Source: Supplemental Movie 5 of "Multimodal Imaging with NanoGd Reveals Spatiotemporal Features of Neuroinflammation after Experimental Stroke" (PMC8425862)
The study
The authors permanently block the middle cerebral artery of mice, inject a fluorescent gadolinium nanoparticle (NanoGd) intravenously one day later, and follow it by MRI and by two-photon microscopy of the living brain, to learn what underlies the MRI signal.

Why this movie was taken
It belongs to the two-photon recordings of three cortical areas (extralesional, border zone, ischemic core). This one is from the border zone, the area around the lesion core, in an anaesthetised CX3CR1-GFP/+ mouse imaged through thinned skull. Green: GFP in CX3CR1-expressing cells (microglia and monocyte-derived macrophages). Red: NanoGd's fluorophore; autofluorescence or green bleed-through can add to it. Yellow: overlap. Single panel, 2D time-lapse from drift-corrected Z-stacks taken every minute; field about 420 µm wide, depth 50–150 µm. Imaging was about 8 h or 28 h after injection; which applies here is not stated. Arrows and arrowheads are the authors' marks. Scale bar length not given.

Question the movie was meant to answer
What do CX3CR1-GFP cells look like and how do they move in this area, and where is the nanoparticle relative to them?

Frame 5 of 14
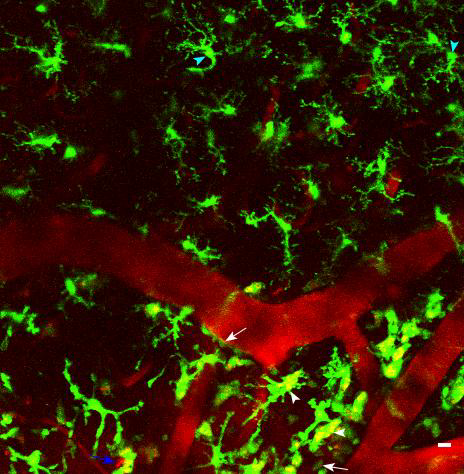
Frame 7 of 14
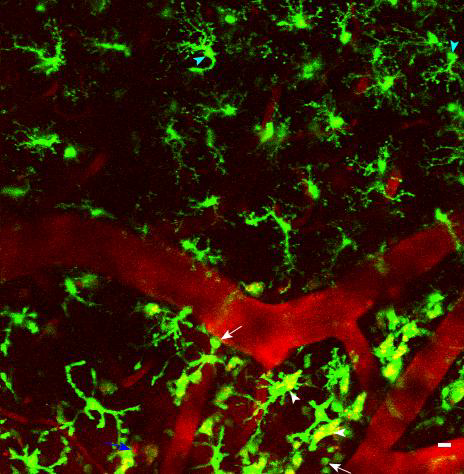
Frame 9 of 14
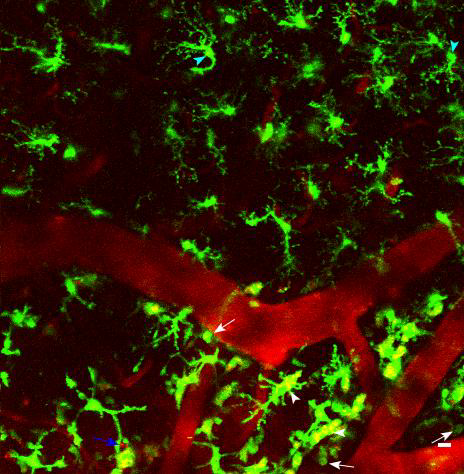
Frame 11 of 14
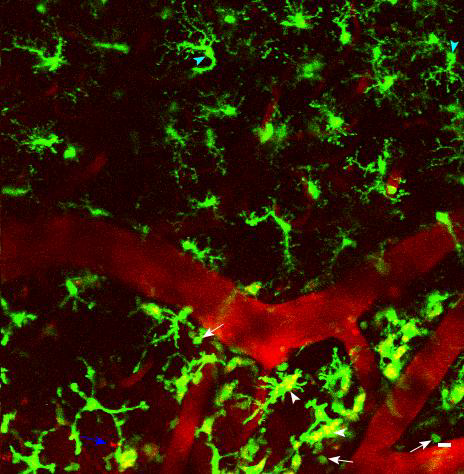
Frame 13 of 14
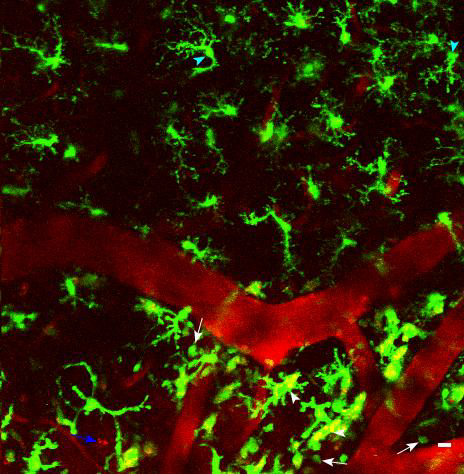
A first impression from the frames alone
A motile NanoGd-bright object with little GFP passes one phagocyte, touches a microglial arm and leaves. The frames show a NanoGd spot with little GFP that changes place minute by minute. It crosses the plump double-positive cell, sits at the meeting point with a microglial arm around frames 9-10, then withdraws, stretching and becoming compact again. Static leakage would not travel like this, so it is probably a carrier cell this reporter misses, such as a neutrophil or a GFP-low monocyte. If so, CX3CR1-GFP undercounts the cells behind the NanoGd signal, and the carrier is inspected without being engulfed. Continuity of identity through the frame 6 overlap is assumed.

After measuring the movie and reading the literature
Nanoparticle-bright, GFP-negative cell crawls past microglia after stroke
One small nanoparticle-bright object with no detectable green reporter crawls past a phagocyte and across a microglial arm beside a mouse stroke lesion; the authors already mark it as a reporter-negative mobile cell, possibly a neutrophil.

What cannot be tested comes first: the movie has no leukocyte marker, no depth and no particle-free time-lapse. Whether the object is a neutrophil, and whether it touches anything, is inference.

What is seen is one small red object in the border zone of a mouse stroke. A search blind to the authors' arrows finds it in 8 of 8 frames, from frame 7 to 14, as the only such track in the movie; shuffling the frames gives no track of that length in 200 trials. It moves 41 µm in seven minutes, 5.9 µm/min on average, with residual drift of at most a tenth of a pixel. Its green is at the level of its surroundings. Static leakage, drift and bleed-through do not explain it.

Several results go against the first description. The link from frame 5 to 7 is weak: there is no precursor at frame 4, an overlap at frame 6 and an outsize step. The object does not withdraw; it comes to the arm from the right, overlaps it, and leaves on the left. The arm was already extending to the plump cell and stayed afterwards. A pause at the junction is followed by a second slow step one to two minutes later, so slowing is not specific to the encounter.

Similar tracks appear in 2 of 5 other movies: six in Movie 6, border zone, and three in Movie 3, core, the latter closer to the shuffled level. None pass in Movie 4, core, or the two extralesional movies, although faint spots are marked there. Movie 6 holds one further clear example of a red spot overlapping a green cell body and coming free.

A NanoGd-laden leukocyte without the CX3CR1 reporter fits best, at about 75%; a neutrophil at about 50%. A GFP-low monocyte, a fragment or an autofluorescent cell remain possible; only two particle-free stroke mice were imaged by two-photon, and the electron microscopy and section panels identify no neutrophil.

The source paper reports this. Its dark blue arrow marks this object, and its text and supplement call such cells GFP-negative, highly mobile and possibly neutrophils, in core and border zone. Neutrophils contacting microglia after stroke were imaged with a genetic label in PMC5854356. That GFP counts miss some carriers follows from the authors' own statement; nobody counted them here. One undescribed crossing is all that is left, so interest is low.

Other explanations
The estimates for rivals 1-3 and 5 overlap (linkage is a separate question from identity) and do not sum to 100%.

1. GFP-low monocyte or other loaded phagocyte, about 20%. For: motile, loaded. Against: green at local background in f11-14. Not excluded without a marker.

2. Debris or a fragment moved by green processes, about 10%. For: small, beside a double-positive phagocyte. Against: steps of about 8 µm/min in f12-14 with no visible green process on it.

3. Unrelated spots joined together. For f7-14 about 5%: 0 of 200 shuffles give an 8-frame track. For the f5-to-f7 link about 40%: gap, large step, no f4 precursor.

4. Drift, static leak or focus change: rejected for f7-14 (drift at most 0.1 px).

5. Autofluorescent leukocyte without NanoGd, about 10%. For: only 2 particle-free stroke mice had two-photon imaging, shown as stills, with average baselines subtracted. Against: no red spots in those stills, though whether red is displayed is not stated.

6. Cell in a capillary, low: no visible vessel follows the path.

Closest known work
Nearest: PMC8425862 (source; opened, passages, supplement, figures): same object, same interpretation. Left as new: only the description of this single crossing.

PMC5854356 (opened, passages): genetically labelled neutrophils and CX3CR1-GFP microglia 24 h after photothrombosis; motile neutrophils, minutes-long contacts, processes extended to passing neutrophils, engulfment. Same: motile non-GFP cell near microglia after stroke. Differs: identity marker, no nanoparticle.

PMC7753044 (opened, passages): LPS inflammation; Ly6G-labelled neutrophils contact microglial processes, some return to blood. Differs: no stroke or particle.

PMC6513908, PMC11077645, PMC10674452 (not opened; search abstracts only): microglia limiting neutrophils in stroke; neutrophil-carried nanoplatform in stroke; neutrophil-nanoparticle interaction in tumours.

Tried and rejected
Loose red-minus-green threshold merged object and background. Replaced by a strict red-only detector, blind to the arrows, with a shuffled-frame control. 'Green below background' rejected with a local ring: it is at background. Arm response: none seen. Cargo transfer to the plump cell: its red excess varies about 22,000-31,000 without a clear jump; not evidence for transfer, and not a sensitive test. Drift and duplicate frames: none. Slowing specific to the encounter: not supported, because a second slow step (1.8 µm) follows at f11-12.

